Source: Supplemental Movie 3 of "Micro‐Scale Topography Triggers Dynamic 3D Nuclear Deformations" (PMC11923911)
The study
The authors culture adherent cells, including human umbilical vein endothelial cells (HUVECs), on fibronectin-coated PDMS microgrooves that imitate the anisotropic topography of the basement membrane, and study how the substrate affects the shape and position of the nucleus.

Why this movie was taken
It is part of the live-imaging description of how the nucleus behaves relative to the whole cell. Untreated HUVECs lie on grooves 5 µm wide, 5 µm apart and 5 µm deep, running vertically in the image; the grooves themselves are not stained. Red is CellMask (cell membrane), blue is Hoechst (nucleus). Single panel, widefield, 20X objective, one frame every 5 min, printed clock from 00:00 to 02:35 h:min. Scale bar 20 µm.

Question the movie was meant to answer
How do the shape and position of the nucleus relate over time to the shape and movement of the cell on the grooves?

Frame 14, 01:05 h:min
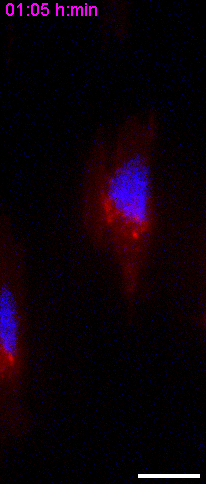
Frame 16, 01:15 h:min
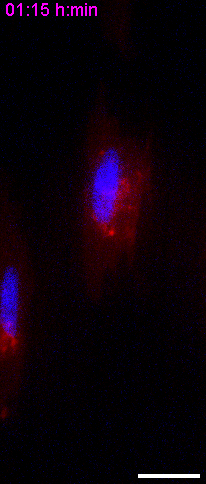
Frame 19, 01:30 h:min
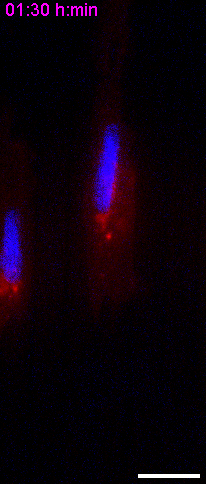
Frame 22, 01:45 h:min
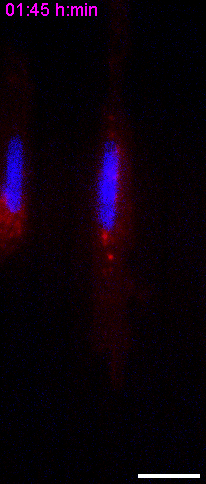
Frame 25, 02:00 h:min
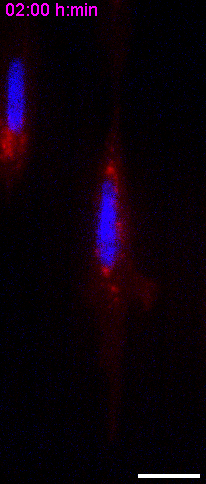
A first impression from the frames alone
A four-ended, H-shaped intermediate: two parallel cell axes coexist with the nucleus as the crossbar before one axis collapses. At 01:10 the cell has two prongs at each end, roughly one groove period or somewhat more apart, with a rounded nucleus between them. A similar form returns at 02:20-02:25, again with paired prongs at both ends. In each case the old pair weakens and the new pair becomes the cell axis. Seeing it twice, in opposite directions, suggests that track switching is a competition between two complete front-rear axes and not a simple sideways step. That the nucleus bridges the two arms and settles with the winning axis is an inference from one cell.

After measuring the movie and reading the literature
Cell briefly straddles two grooves while changing lanes
In both lane changes of one filmed endothelial cell on a grooved surface, the cell briefly had four ends along two lanes while its nucleus rounded up and shifted sideways, but the film does not show that a contest between the two lanes decides where the nucleus goes.

Two limits come first. The decisive tests (many crossings, actin or adhesion imaging, removing a prong) cannot be run on these movies, and only one of the two events is finished when the film ends. What follows describes one cell.

An endothelial cell on parallel grooves normally lies along one or two lanes with a long, narrow nucleus. This cell changes lanes twice, left and then back right. In 2 of 2 crossings it takes a four-ended form: frame 15 (01:10) and frames 29-32 (02:20-02:35), found at all six detector settings. Three of four prong pairs are 8-10 um apart, near the 10 um period; the first top pair is 15.5 um. The nucleus rounds up (aspect ratio 1.23 and 1.46) and shifts 9-10 um. Movie 4, the only other membrane movie, gives at best a marginal frame during its crossing, and none at the strictest setting. The form is therefore robust in 2 of 3 imaged crossings.

It is less specific than it looks. At looser settings frames 22, 24 and 25 also count, while the nucleus is still long and unmoved, and Movie 4 has paired top prongs in frames 1-3 without nuclear movement.

The contest reading is only partly supported. In both events the lower old prong shortens as the new one lengthens. But the new ends grow from one side lobe, and length does not consistently predict the nucleus. In event 1, mid-crossing and equal length share a frame. In event 2 the nucleus is midway at 02:15, with 36.5 um new against 61.9 um old, and equality comes at 02:25. Earlier ratios of 0.83 and 0.74 (frames 19, 20) brought no crossing. The event-2 old upper prong touches a neighbour and cannot be measured.

Nor does the nucleus simply follow a lobe. At frames 1-2 a left lobe reached 18-20 um from the nucleus, as far as the later successful one, and withdrew while the nucleus stayed. Three of four large lobes, including one in Movie 4, preceded a crossing.

The source paper already draws the first event in Fig. 3D, Cell1, 50 min, and states that a membrane protrusion into an adjacent groove precedes nuclear exit. Two-fibre straddling, lateral bridging and arm competition in HUVECs are published. What remains is a measured description, the return crossing and a failed lobe, in one cell. The likeliest reading is lateral spreading with contact guidance, about 60%; the mechanism is untested.

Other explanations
1. Two complete axes compete and the winner takes the nucleus (about 20%). For: bottom lengths swap order in 2 of 2 events. Against: resolved in 1 of 2; nucleus leads parity in 1 of 2; no polarity marker; new ends arise from one lobe. Tests needed: many crossings, adhesion/actin imaging, prong ablation. None can be run here.
2. Incidental fraying of a cell spanning several lanes, unrelated to crossing (about 15% as the whole account, likely part of it). For: paired top prongs in Movie 4 frames 1-3 with an unmoved nucleus; bottom pairs in main frames 22, 24, 25; looser thresholds a check, 24 and 25 four-ended before the nucleus moves. Against: clearest forms coincide with both main-movie crossings at all six settings.
3. Artefact (about 5%). Neighbour contact affects one of eight prongs (old top, event 2); the frame-26 gain step changes visibility, but signal-relative thresholds still find both events.

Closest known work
Nearest: PMC11923911 (source, opened): the first event is drawn in Fig. 3D and lobe-before-nucleus is stated. Left as new: only the measurement, the second (return) event, and the lobe that failed.
PMC7374753 (opened, passages): lateral protrusions to neighbouring aligned fibres let fibroblasts spread onto more fibres; same bridging step, no nuclear lane change in passages read.
PMC5809563 (opened, passages): cells straddling two parallel fibres are called 'rectangular'; same geometry as a lasting state.
PMC9443471 (opened, passages): parallel-cuboidal cells on fibre doublets, nucleus shape by fibre number; not lane changing.
PMC12757058 (opened, passages): HUVEC arms compete in seesaw fashion on hexagonal networks; same winning/losing-arm idea at junctions.
PMC7357833 (opened, passages): cells bridge one or two adhesive lines depending on the gap.
PMC9120158 (opened, passages): HUVECs on microgrooves, monolayer streams; no such shape in passages read.
PMC10150694 (abstract only): competing fronts in neutrophils.

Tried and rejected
Groove or ridge under each prong: dark lines shift with row and are weak near the cell, so not claimed. Top-prong old/new ratio in event 2: rejected, neighbour contact. Simple 'nucleus follows the lobe' rule: rejected as stated, because the frame 1-2 lobe failed. 'Four-ended only at crossings': holds at strict thresholds only. Movie 4 side extents in a check: the left edge runs into the search limit (x 30), so left reach was not used. Movies 1 and 2 have no membrane signal.

